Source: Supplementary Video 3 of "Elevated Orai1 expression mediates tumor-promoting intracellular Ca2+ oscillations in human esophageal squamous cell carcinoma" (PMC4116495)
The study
The authors examine store-operated calcium entry, the calcium channel Orai1 and intracellular calcium signalling in human esophageal squamous cell carcinoma, using patient tissue, cultured cell lines and mouse xenografts.

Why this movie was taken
If the match is right, it shows living KYSE-150 carcinoma cells treated with 20 µM skf-96365, a blocker of store-operated calcium entry. Cells were loaded with the calcium dye Fluo-4 AM (3 µM) and imaged with a 20X objective (NA 0.75) at 37 °C, 5% CO2, in normal medium without phenol red. Fluo-4 brightens when intracellular calcium rises; here it is displayed in blue, with brighter signal paler blue to cyan. Single panel, 64 frames. Frame interval, scale and whether the drug was present from the first frame are not stated; cells were scored over 10 min of recording.

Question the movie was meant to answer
How does intracellular calcium in individual cells behave over time in the presence of the blocker?

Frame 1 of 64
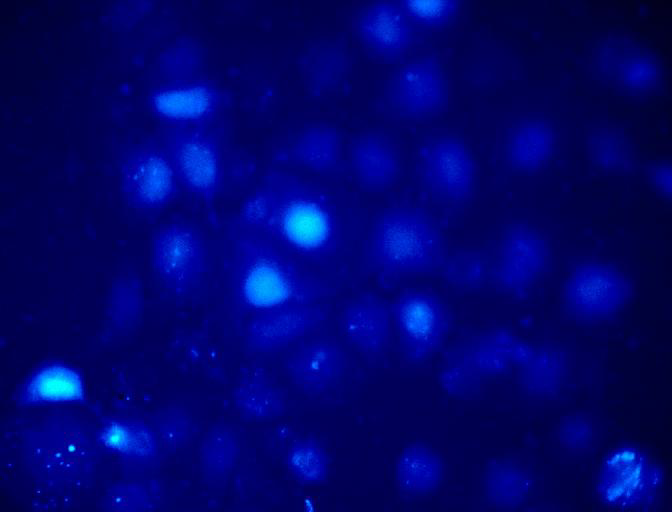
These are probably KYSE-150 esophageal carcinoma cells, whose cytosolic calcium is reported by Fluo-4. In such cells, growth signals typically generate IP3, which opens channels in the endoplasmic reticulum (ER) and releases stored calcium. As the store empties, STIM1 in the ER membrane opens Orai1 in the plasma membrane, and the calcium that enters lets SERCA pumps refill the store. Release, entry and pumping can repeat as oscillations. If skf-96365 is present, it should restrict this entry, so stores would refill poorly and repeated spikes should fade; the drug also affects other channels, including TRPC, so it does not isolate Orai1.

At this moment most cells look quiet, with a weak, diffuse Fluo-4 signal that probably reflects low resting calcium. A handful of scattered cells are much brighter, several of them compact and rounded, while their neighbours stay dim, so there is no sign of a calcium rise shared across the sheet. Those cells could be caught in a spike, could hold calcium high because they are stressed or dividing, or could simply be thicker or carry more dye. The bright puncta in some cells are probably dye trapped in organelles such as lysosomes. Only change over time can separate these possibilities.

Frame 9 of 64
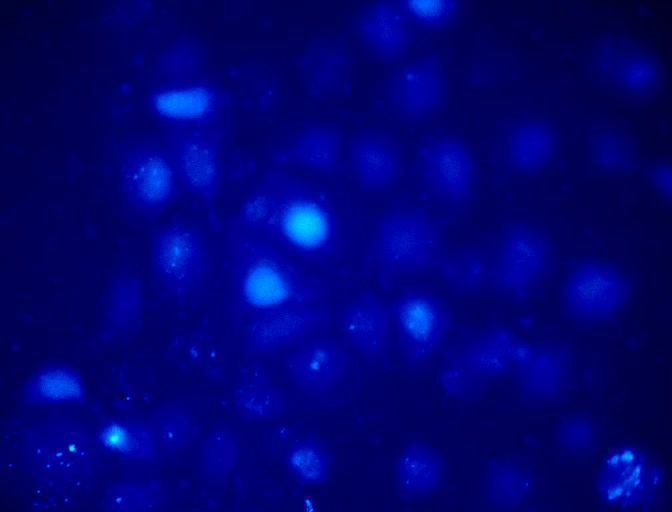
Several cells are clearing calcium from the cytosol, each on its own, while a few others are already cycling. The dome-shaped cell at one side of the sheet began among the brightest and loses nearly half of its Fluo-4 signal above background, with its outline unchanged. One of the paired oval cells, a cell near the middle of the sheet and one near the top lose about 40–45%. Uniform bleaching would not single out these cells, so they were probably caught on the falling side of calcium transients, with SERCA and plasma-membrane pumps outpacing release and entry. Dye leakage remains possible.

On the opposite side of the sheet, two faint neighbours show brief rises. The outer one, cut by the edge of the field, brightens near frames 5 and 9; the inner one falls to frame 6 and brightens again by frame 9. A dim cell just below a small bright oval cell flickers up at frames 3, 6 and 8, too quick to be well resolved. If the blocker is present, it has not silenced these cells.

The two compact bright cells in the centre lose only about 10%, which favours sustained high calcium, heavier dye loading or bleaching over a brief spike. Near the dome-shaped cell, another cell's diffuse signal falls while its bright spot persists, supporting trapped dye there.

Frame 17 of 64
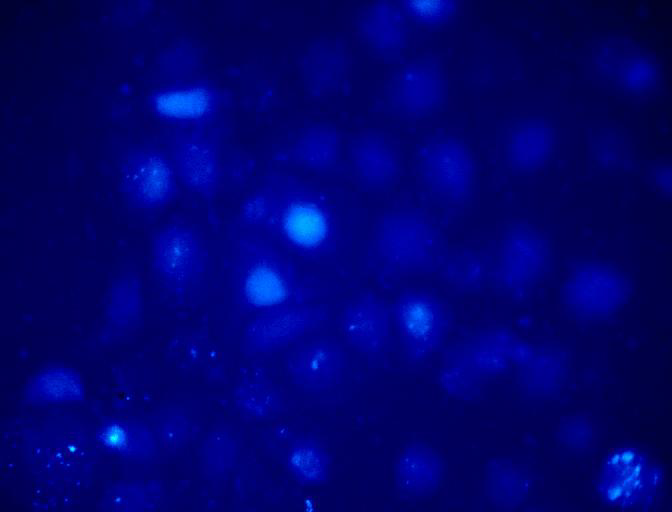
The dome-shaped cell finishes its calcium clearance and settles, while several dimmer cells keep firing small transients. Its Fluo-4 signal reaches a floor at frame 12 and stays near it, with one small hump around frame 15, in an unchanged outline. A fall that stops suits a transient returning to rest, with pumps now balancing leak and entry, better than steady dye loss or bleaching, which should have continued.

The elongated cell next to the dome-shaped one brightens at frame 12 and relaxes. The two faint neighbours on the opposite side both brighten at frame 14; the inner one's last rise was at frames 9–10, so it is repeating every five frames or so. The flickering dim cell brightens at frames 11, 13, 15 and 17 while the cells around it do not, so this is its own rapid cycling and not lamp flicker. Repeated release of this kind needs the ER store to recharge between rises, by SERCA recycling, by remaining entry or by both.

The two compact central cells lose roughly another tenth and show no spike, so sustained calcium, heavy dye loading and bleaching all remain possible. The cell beside the dome-shaped one loses more diffuse signal around its persistent bright spot, as trapped dye would allow.

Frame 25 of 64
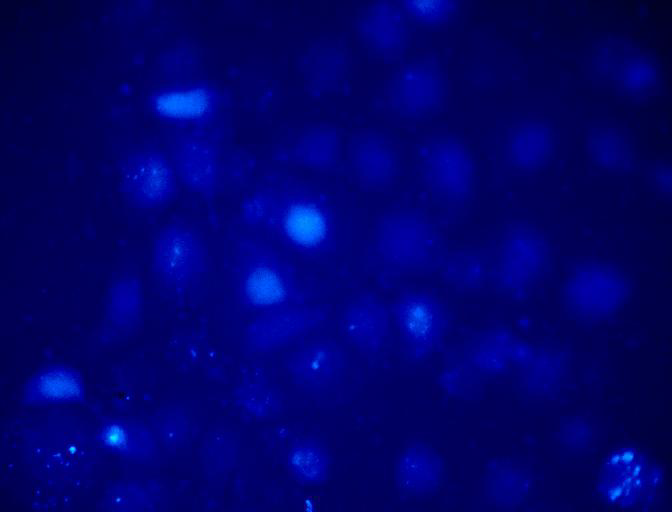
The dome-shaped cell is raising its calcium again. Its Fluo-4 signal stays low through frame 18, climbs to a peak at frame 23 and is only slightly lower now, though well below its level at frame 1. A reversible fall and rise in an unchanged outline shows that the earlier dimming was not simply dye loss. The cell probably kept or regained enough stored calcium for another IP3-driven release; renewed entry could also contribute, because block may be incomplete or the drug not yet acting.

The elongated cell next to it fires twice, at frames 19 and 24. The first peak comes as the dome-shaped cell is only starting to rise, and the cell dips while the dome-shaped cell nears its peak, so the two run separate cycles. The faint inner neighbour on the opposite side brightens at frames 20 and 25 and falls back between, continuing its rhythm of about one rise per five frames; the outer one has smaller rises near 19 and 23. These are small but repeated transients, so the activity is cell-autonomous and not a spreading wave.

The clumpy cell near one corner brightens to frame 21, in its diffuse signal as well as its clumps, then drops; this could be a calcium rise in a cell that also holds trapped dye. The compact central cells keep dimming slowly without spiking.

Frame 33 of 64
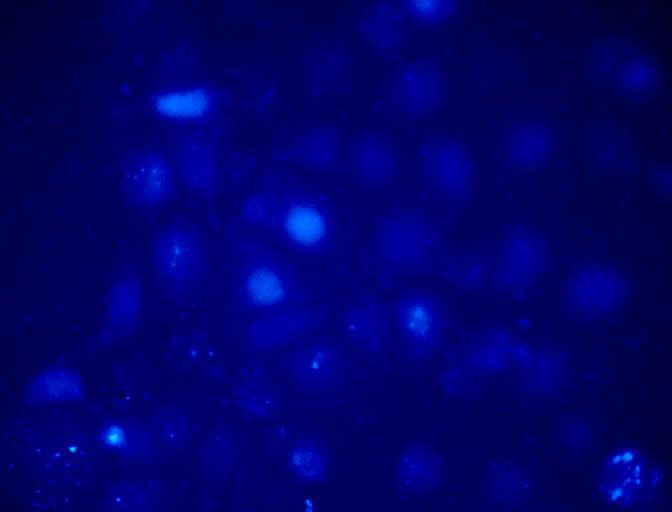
The dome-shaped cell is bringing its second calcium transient down. Its Fluo-4 signal declines from frame 25 through 33, almost to its earlier floor, in an unchanged outline. The fall takes about ten frames from the peak, against five for the rise. That asymmetry fits rapid release or entry followed by gradual clearance, probably by SERCA and plasma-membrane pumps. With a second fall after a rise, this cell is a slow oscillator.

The elongated cell next to it drops to a low at frame 28, then climbs to a new peak at frame 33 while the dome-shaped cell is still falling. The opposite directions argue against a shared wave or illumination change; each cell probably runs its own release and refilling cycle. The elongated cell's new peak is at least as strong as its earlier ones, so its store does not seem to be running down.

The faint inner neighbour on the opposite side manages only a weak rise at frame 29 and is quiet by 33, and the outer one is quiet from about frame 27. The flickering dim cell still brightens at frames 28, 30 and 32. Calcium activity therefore persists in a minority of cells, perhaps through store recycling or incomplete block. Most of the sheet, including the compact central cells, only dims slowly.

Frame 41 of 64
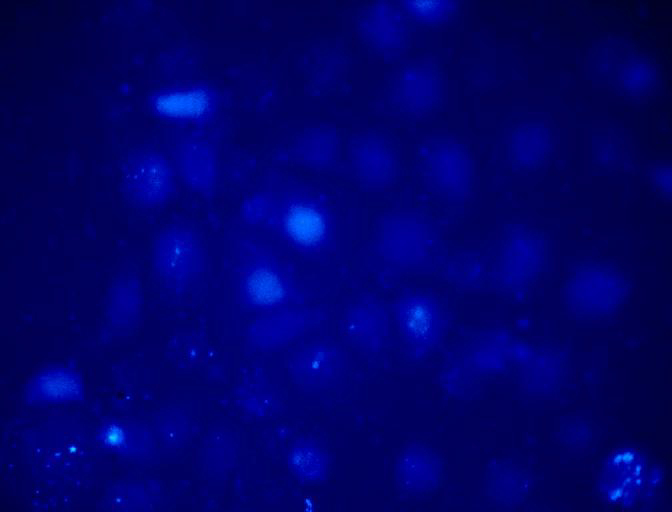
The dome-shaped cell fires a third calcium transient. Its Fluo-4 signal bottoms out at frame 34, climbs steeply to a peak at frame 39 and has lost most of that rise by 41. The peak comes 16 frames after the last and is at least as high, so the cell's store is probably being recharged between releases, by SERCA recycling, residual entry or both. That argues against complete loss of refilling in this cell. This time the fall is as quick as the rise, so the rapid-rise, slow-clearance pattern I described earlier does not hold for every cycle.

The elongated cell next to it falls from its frame 33 peak to a low at 37 and is recovering slowly, again out of step. The two faint neighbours on the opposite side resume: the outer one brightens at frames 35 and 41, the inner one at 36–37. A cell near the top brightens weakly around frame 36. The clumpy cell near one corner brightens for about two frames around 39, in its diffuse signal as well as its clumps, which suggests a brief calcium rise and not just moving dye. That peak coincides with the dome-shaped cell's, but the two are far apart and nothing spreads between them, so coincidence is likely. The compact central cells show no spike.

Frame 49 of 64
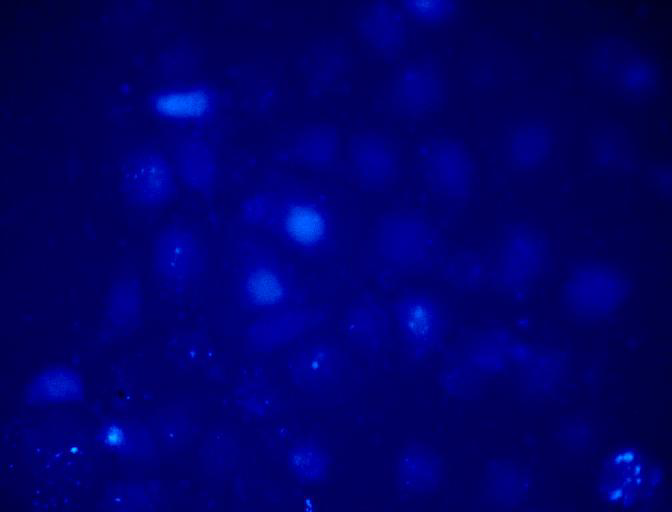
The dome-shaped cell completes the clearance of its third transient and returns to rest. Its Fluo-4 signal falls until about frame 43 and reaches the same floor it held before each earlier rise, with only a small hump near frame 47. Pumping probably outpaced release and entry at first, and the two then came into balance. A stable floor after three falls suggests that resting calcium is well defended in this cell, even if entry is restricted. The frames do not show whether the ER store is refilling during this pause.

Other cells keep cycling. The elongated cell next to it builds to a peak at frame 44, drops to a low at 48 and is turning up again at 49. On the opposite side, the outer faint cell fires again at frame 45 after its rise at 41, and the inner one brightens at frames 42 and 48. These rises remain small and unsynchronised, and they have not clearly faded relative to the previous ones.

The upper of the two compact central cells and the bright elongated cell near the top hardly change, and the lower compact cell dims further, so sustained calcium, heavy dye loading and bleaching remain open for them. Activity confined to a minority of cells fits partial block of entry but could equally be natural variability.

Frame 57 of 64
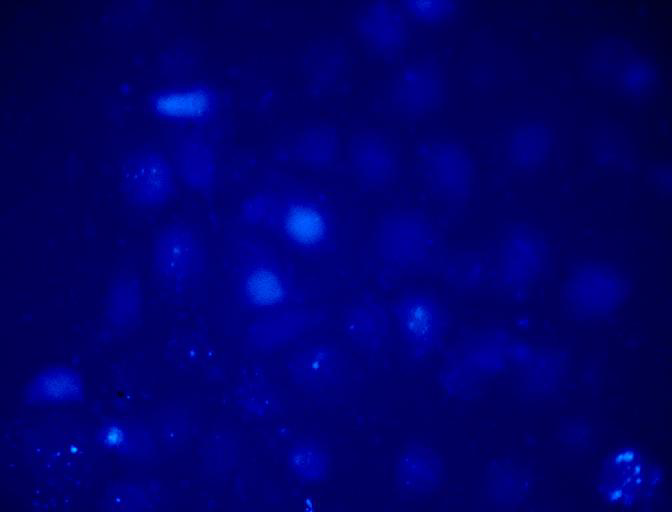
The dome-shaped cell makes only a small calcium rise where a full transient might have come. Its Fluo-4 signal lifts to a low peak at frame 52, about a quarter of the height of the third transient, and stays slightly above its floor through frame 57. Its last two full peaks were 16 frames apart, so another was due around frame 55. The small rise could mean a weaker release from a store that has not fully recharged, a longer cycle, or ordinary variation. Poor recharging would fit restricted entry under the blocker, but one weak cycle cannot show that.

The dome-shaped cell's weakening is not shared by its active neighbours. The elongated cell next to it fires at frame 50, falls to a low by 54 and is climbing again at 57. On the opposite side, the outer faint cell brightens at frames 51 and 54 and the inner one at 55. If the blocker is present, these cells still recharge their stores well enough for small repeated releases, perhaps mainly by SERCA recycling what they release. The clumpy cell near one corner also brightens slightly at 51.

The compact central cells and the bright elongated cell near the top show at most slight brightening around frame 55; sustained high calcium and heavy dye loading remain indistinguishable in them.

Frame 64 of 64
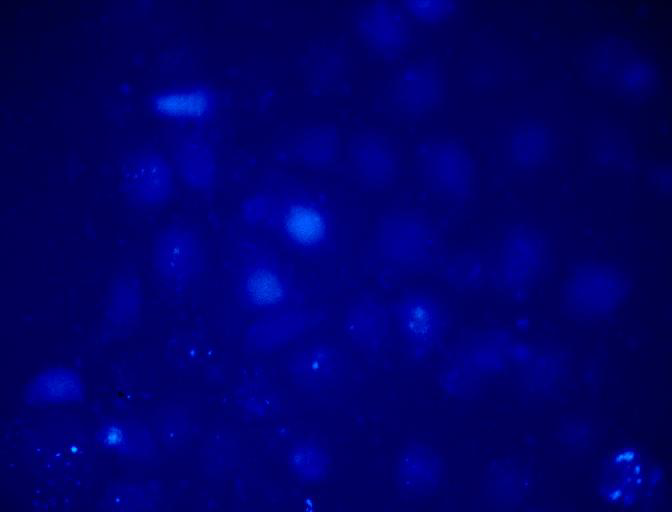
The dome-shaped cell ends the recording by letting its calcium slip back to its floor, without a fourth full transient. Its Fluo-4 signal dims modestly from frame 57 to 64, so pumping slightly exceeds release plus entry. The small rise of frame 52 therefore did not build into a strong release. That would fit a store that is refilling poorly, but a longer natural pause explains it equally well.

The smaller oscillators are still active. The elongated cell next to it peaks at frame 59 and falls again, and on the opposite side the inner faint cell brightens at frame 60 and the outer one at 61. Over the movie the elongated cell has fired about every eight frames and the inner faint cell about every six, with no clear loss of strength in the elongated cell. In these cells, therefore, stores kept recharging to the end.

The two compact central cells never gave a clear spike, and by now have lost about 40% and 50% of their starting signal; bleaching, dye loss and a slow calcium decline cannot be separated. The bright elongated cell near the top dims abruptly in the last two frames, too late to interpret. Overall, one cell oscillated strongly, a few fired small, repeated, unsynchronised transients, and most only dimmed. That fits reduced but not abolished calcium activity under skf-96365, though only comparison with identified untreated cells could show a reduction.

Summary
These are probably KYSE-150 carcinoma cells, with cytosolic calcium reported by Fluo-4. In such cells, IP3 releases calcium from the ER, the emptied store opens Orai1 through STIM1, and SERCA refills the store; repeated cycles give oscillations. Skf-96365, if present, should hinder refilling.

At frame 1 a few scattered cells are bright. By about frame 17 several have lost more than half of their signal, including the dome-shaped cell, one of the paired oval cells, one mid-sheet and one near the top. The dome-shaped cell then peaks twice more, at frames 23 and 39, returns to the same floor each time, and gives only a small rise at 52. Other cells fire small transients throughout: the elongated cell next to it (eight peaks, frames 3–59), and two faint neighbours on the opposite side of the sheet (about ten peaks each). A dim cell flickers every two or three frames, most clearly before frame 33. The two compact central cells only dim, by about 40–50%, through bleaching, dye loss or falling calcium. No wave crosses the sheet.

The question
The movie answers partly. Individual cells differ: most only dim slowly, several show one early fall (frames 1–17), one gives large slow transients, and a few oscillate weakly but persistently, the elongated cell about every eight frames and the inner faint neighbour about every six, to the end. So calcium activity is sparse and unsynchronised, but not absent, and in these small oscillators it does not clearly run down. In other work more than half of untreated KYSE-150 cells oscillate, and Orai1 knockdown or channel blockers slow the oscillations [PMC8836083]. Here only about one in six bright spots rose repeatedly by one simple criterion. By the same criterion, two other movies of the set were far more active and one was almost silent, but they carry no labels, so they cannot serve as controls. The movie alone cannot show that the blocker reduced activity: drug timing and frame interval are unknown, the movie's identity is uncertain, and dimming may include bleaching.

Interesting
First, the early falls cluster: several separate cells dim by frame 17, and most do not clearly recover. Drug addition, or a handling or light stimulus just before recording, could have raised calcium briefly in them. Confidence is low to moderate. Record a baseline before adding drug or vehicle, using a ratiometric dye.

Second, the active cells keep different rhythms: large transients 16 frames apart in the dome-shaped cell, small ones about every eight and six frames in others, and a flicker near the limit of the sampling. Store size, IP3 signalling or dependence on Orai1 may differ between them. The heterogeneity is clear; its cause is a guess. Image faster, remove external calcium, compare Orai1 knockdown, and stain the same cells for Orai1 and STIM1 afterwards.

Third, the clumpy cell near the lower right goes from bright clumps in diffuse signal to more discrete puncta by frames 33–64, yet its diffuse signal also rises briefly near frames 21 and 39. Dye may be trapped in lysosomes or autophagic vesicles while the cytosol still gives calcium rises, so the cell may be stressed but still alive. The change is clear, the identity of the puncta uncertain. Co-label with LysoTracker and a viability dye.

